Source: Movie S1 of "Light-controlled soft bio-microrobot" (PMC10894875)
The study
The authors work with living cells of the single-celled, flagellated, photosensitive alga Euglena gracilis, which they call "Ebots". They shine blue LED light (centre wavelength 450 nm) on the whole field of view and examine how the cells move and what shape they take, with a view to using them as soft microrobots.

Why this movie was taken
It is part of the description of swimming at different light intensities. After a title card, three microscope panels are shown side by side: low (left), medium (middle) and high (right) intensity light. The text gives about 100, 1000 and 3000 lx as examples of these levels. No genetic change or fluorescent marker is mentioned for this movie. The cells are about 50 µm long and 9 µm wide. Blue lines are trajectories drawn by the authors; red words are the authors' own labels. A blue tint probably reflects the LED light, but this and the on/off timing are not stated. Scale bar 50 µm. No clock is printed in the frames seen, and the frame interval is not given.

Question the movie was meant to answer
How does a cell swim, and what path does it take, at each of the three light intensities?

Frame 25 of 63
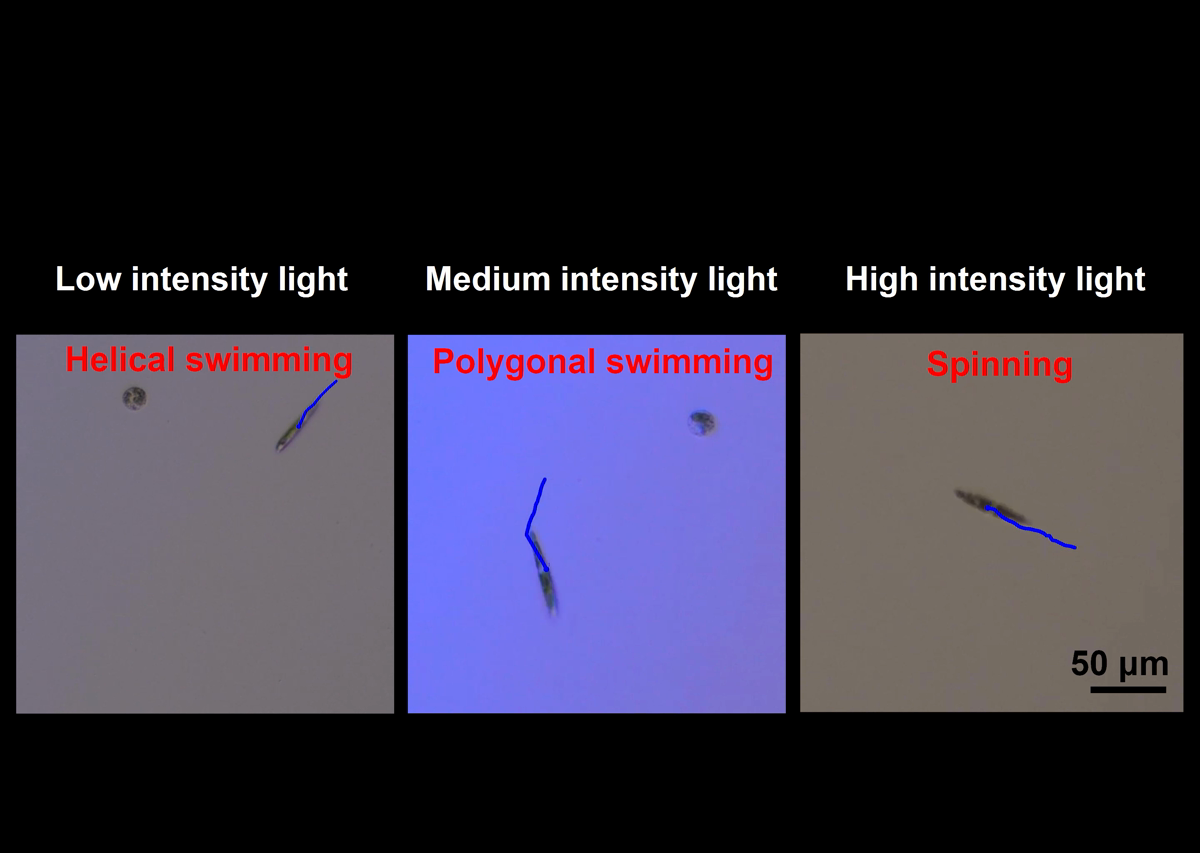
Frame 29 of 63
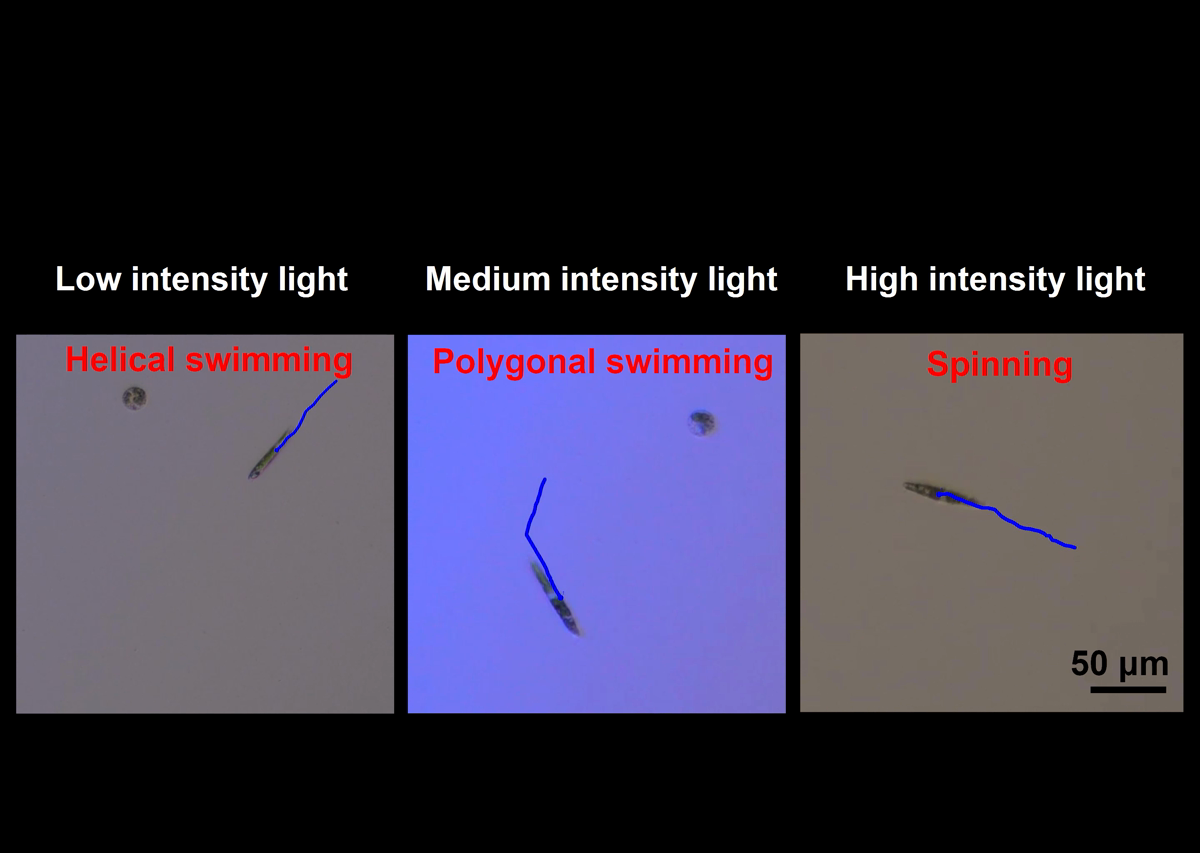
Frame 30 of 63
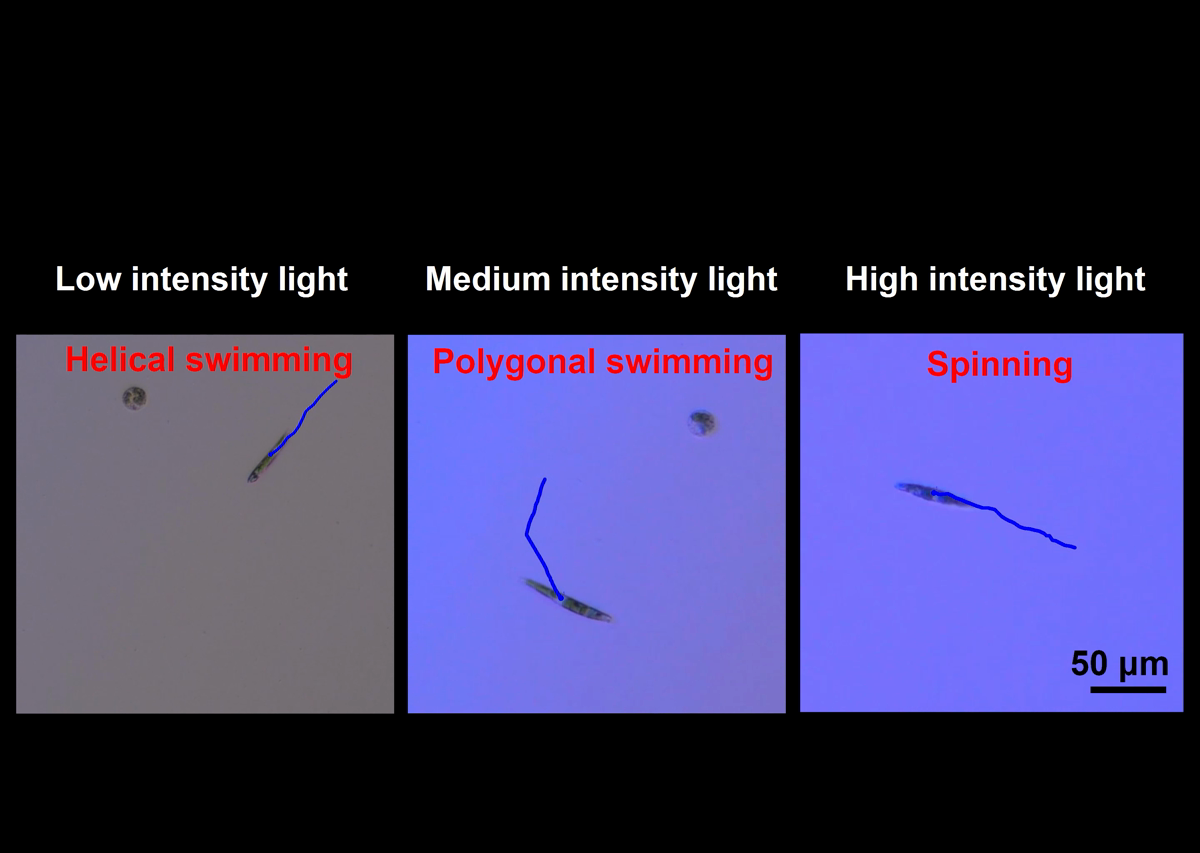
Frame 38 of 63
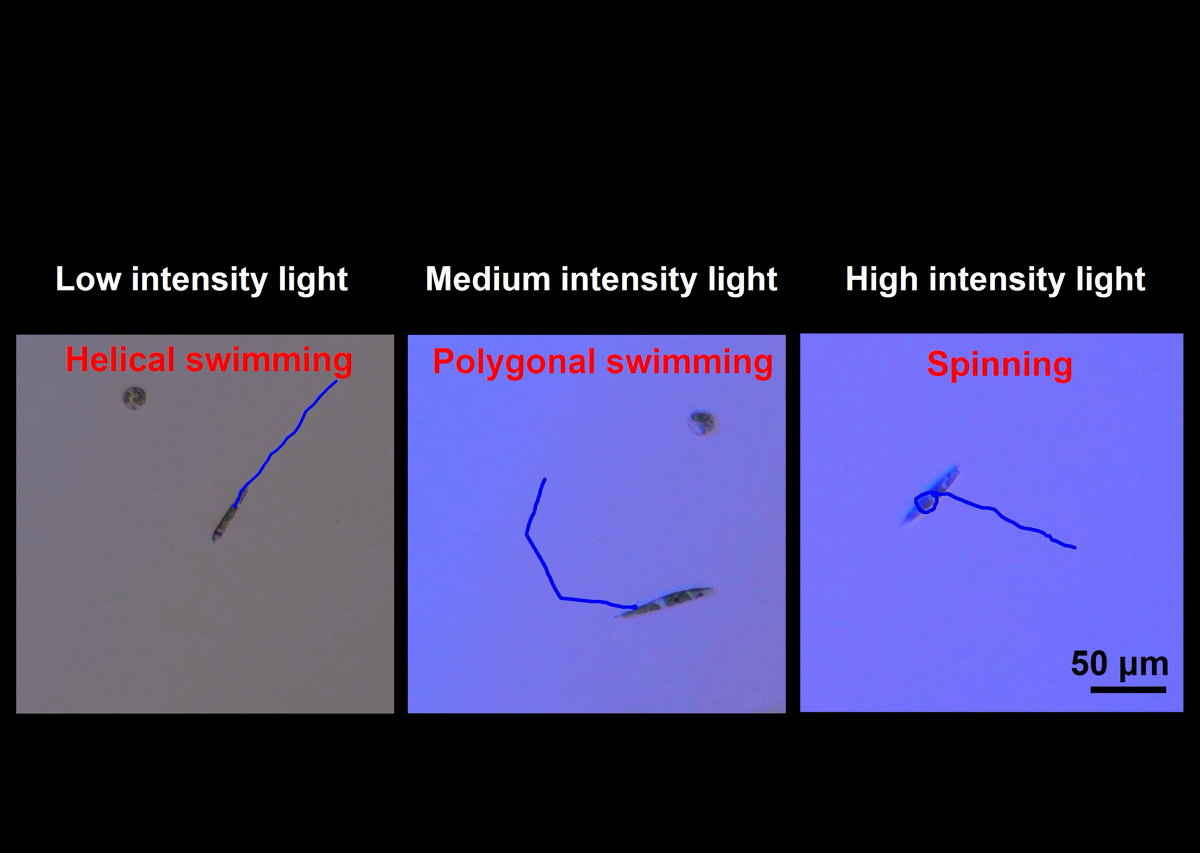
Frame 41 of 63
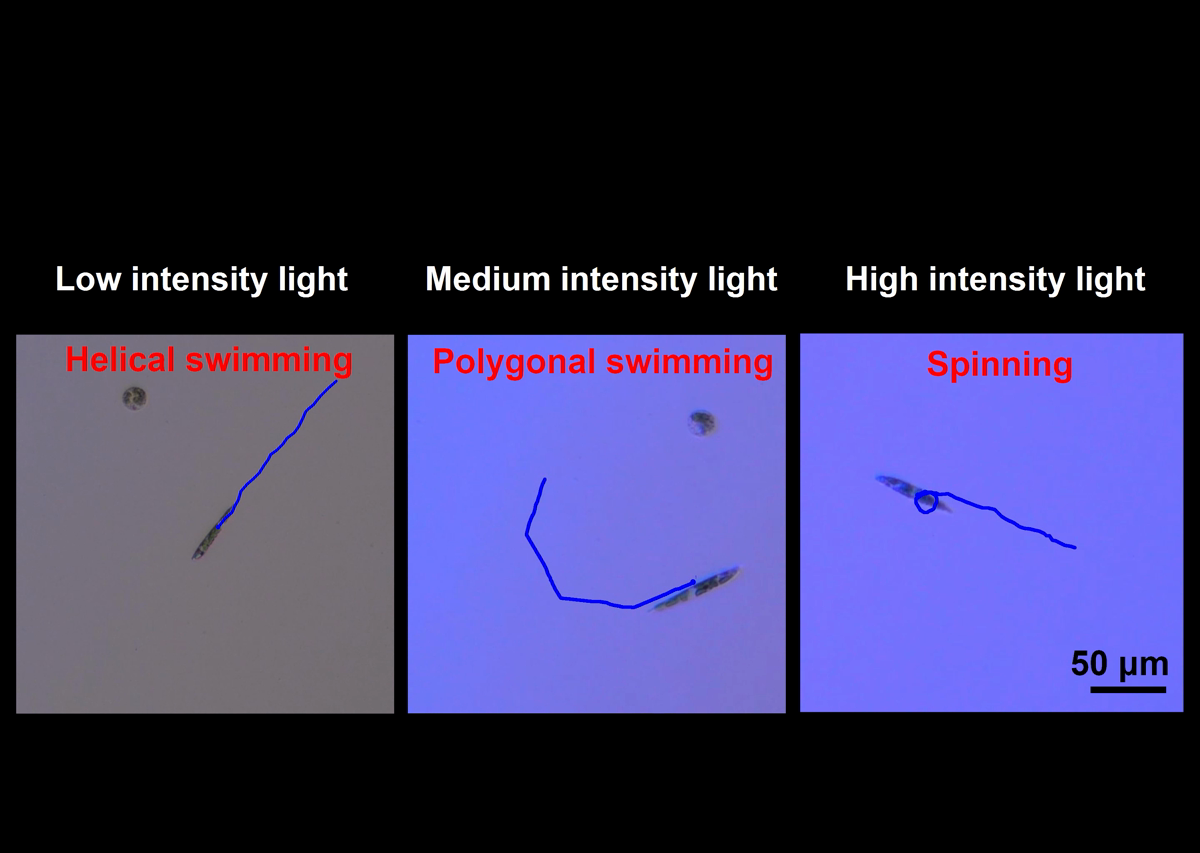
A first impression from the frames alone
Peak turning rate looks alike at medium and high light; mainly turn duration differs. Seen: the medium-light cell's fast swings are roughly 30-40 degrees per frame. The high-light cell's spin averages roughly 35-40 degrees per frame (about 1.4 turns over about 13 frames). Inference: the sideways-pulling beat may be nearly all-or-none, with light setting how long it stays on rather than how strong it is. A spin would then be turning bouts with no run between them. Polygons and spinning are known from other work; the matched turning rate is the point to test. Only one cell per intensity is tracked, and equal playback rates are assumed.

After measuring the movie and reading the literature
Similar turning speed at medium and bright light?
In this movie the one Euglena spinning in bright light turns about twice as far per video frame as the one cell turning in medium light, so the claimed match fails when like is compared with like, and the on/off turning idea behind it is already published.

The claim needs real timing, and there is none: S1 has no clock and the Methods give no frame rate. It also rests on one cell per light level. What follows is per displayed frame.

Euglena swims with one flagellum and can swing its beat to the side to turn. The first reader noticed that the medium-light cell's turns look as fast as the bright-light cell's spin, and suggested that light sets how long the turning stroke lasts, not its strength.

The figures are roughly right but mismatched. The medium cell makes six turns, and in three of them a single frame reaches 30 degrees or more. The bright-light cell turns 504 degrees in 13 frames, about 39 per frame. That sets a brief peak against a long average. Like for like, the spin is faster: 37 against 21 degrees per frame over two-frame windows, 39 against 17 over whole bouts, and 34 against 17 using only lit frames. Six of 13 spin steps exceed all 20 medium bout steps. The 81-degree peak is inflated by foreshortening.

Could display speed explain this? Panels in S2 repeat frames at different cadences, and S3 lit periods imply 67-133 ms per frame if the paper's durations apply. S1 itself shows no repeats. Scaling by run speed leaves a ratio of about 1.3-2.2, depending on the run chosen. So equality is neither shown nor strictly excluded.

The broader idea fares better, though the beat itself is not visible here. The S1 medium cell and two usable S2 cells alternate runs with turning bouts. In two usable S3 clips, turning continues for two to five frames after the tint ends and then stops sharply; but in the 240-degree clip turning slows while the light is still on.

That idea is known. The source says the same lasso-like stroke turns the cell at medium light and, sustained, spins it in bright light, and Fig. 2h plots angle against illumination time. Tsang and Riedel-Kruse (PMC11588070) imaged two main beat patterns and propose that switching between them yields polygons and spinning, with about 20 degrees per beat. What remains open is whether turning rate in a bout is the same at both light levels. Neither paper compares it in the passages read; supplementary images and the earlier polygon paper were not seen.

Verdict: the matched rate is not supported here, the mechanism is already known, and interest is low. Timed, full-rate video of the same cells at several intensities would decide it.

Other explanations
1. Turning rate rises moderately with light (larger share or strength of turning beats). For: every like-for-like measure in S1 is higher in the high cell. Against: 1 v 1 cell, different size, no clock. About 45%.

2. Display cadence sets the ratio. For: S2 panels shown side by side carry different numbers of repeated frames (n=3 five found by one threshold and about every fourth by eye of the difference trace; n=4 eleven; n=5 one); S3 lit periods are 5, 12, 14, 22, 20 and 18 frames, so 67-133 ms/frame if the paper's 400-2400 ms apply to these clips. Against: S1 has no exact repeats after the opening frames, so a mismatch there is not shown. About 50% that it matters; overlaps the other rivals. A rough roll clock (axis wobble about every 4 frames before light in the high cell, from only 14 frames; turns every 6.6 frames in the medium cell) would shrink the ratio to about 1.4, but turning may itself lengthen the medium interval.

3. Foreshortening: the high cell shortens at frames 42-45, inflating the 81-deg step. It does not remove the lit-only excess of 34 v 17 deg/frame. Very likely for the peak only.

4. Size: medium cell about 100 px, high about 80 px, panel scales not certain to match. Untested.

5. Rate proportional to light (about 3 times): not favoured by 1.3-2.3, not strictly excluded without a clock.

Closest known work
PMC11588070 (Tsang & Riedel-Kruse, PNAS 2024; opened), the nearest. Same: high-speed imaging of held E. gracilis shows two main beat patterns (swimming, turning), light switches between them, and sequenced switching is proposed to explain polygonal swimming and localized spinning; steering is discrete, about 20 deg per turning beat. Differs: passages read give no body turning rate for polygon turns against spins; its model has turning-rate terms proportional to light. Left as new: only whether rate within a bout is the same at about 1000 and 3000 lx in free cells, which this movie does not show.

PMC10894875 (source; opened): same account in words, plus linear turning angle at high light; no cross-intensity rate.

PMC5325543 (opened): on-site rotation while strong blue light lasts; no rate comparison in passages read.

PMC9986316 (opened): speed against curvature radius in free cells; not the turning beat.

PMC8075587 (not opened; search result): mechanics of the spinning-lasso beat.

The earlier polygonal-motion paper cited by PMC11588070 was not returned by search and not read; it may hold the comparison.

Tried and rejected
Repeated-frame test in S1: none after the opening frames; the same test finds them in S2. Shared frame-drop between S1 panels: step sizes uncorrelated (r -0.32 to 0.14), a noise-limited test.

Run-speed clock: my first ratio of 1.4 used only pre-light runs; post-light runs give up to about 2.2, so the scaling does not rescue the match. Roll clock: weak (14 frames, autocorrelation 0.33 at lag 4); no usable roll signal in the low cell.

PCA segmentation of the high cell was broken by the drawn loop, replaced by the bar fit. Bar fit is invalid after about frame 53 (crop ends); unused, apart from one run ending at 53. Bar fit failed on S2, replaced by segmentation. S2 n=3 is line-contaminated (its 404 deg per body length is outside the other cells but not trusted) and n=infinity unusable. In S3, arrows spoil 60, 120 and 300 deg clips and parts of 240.

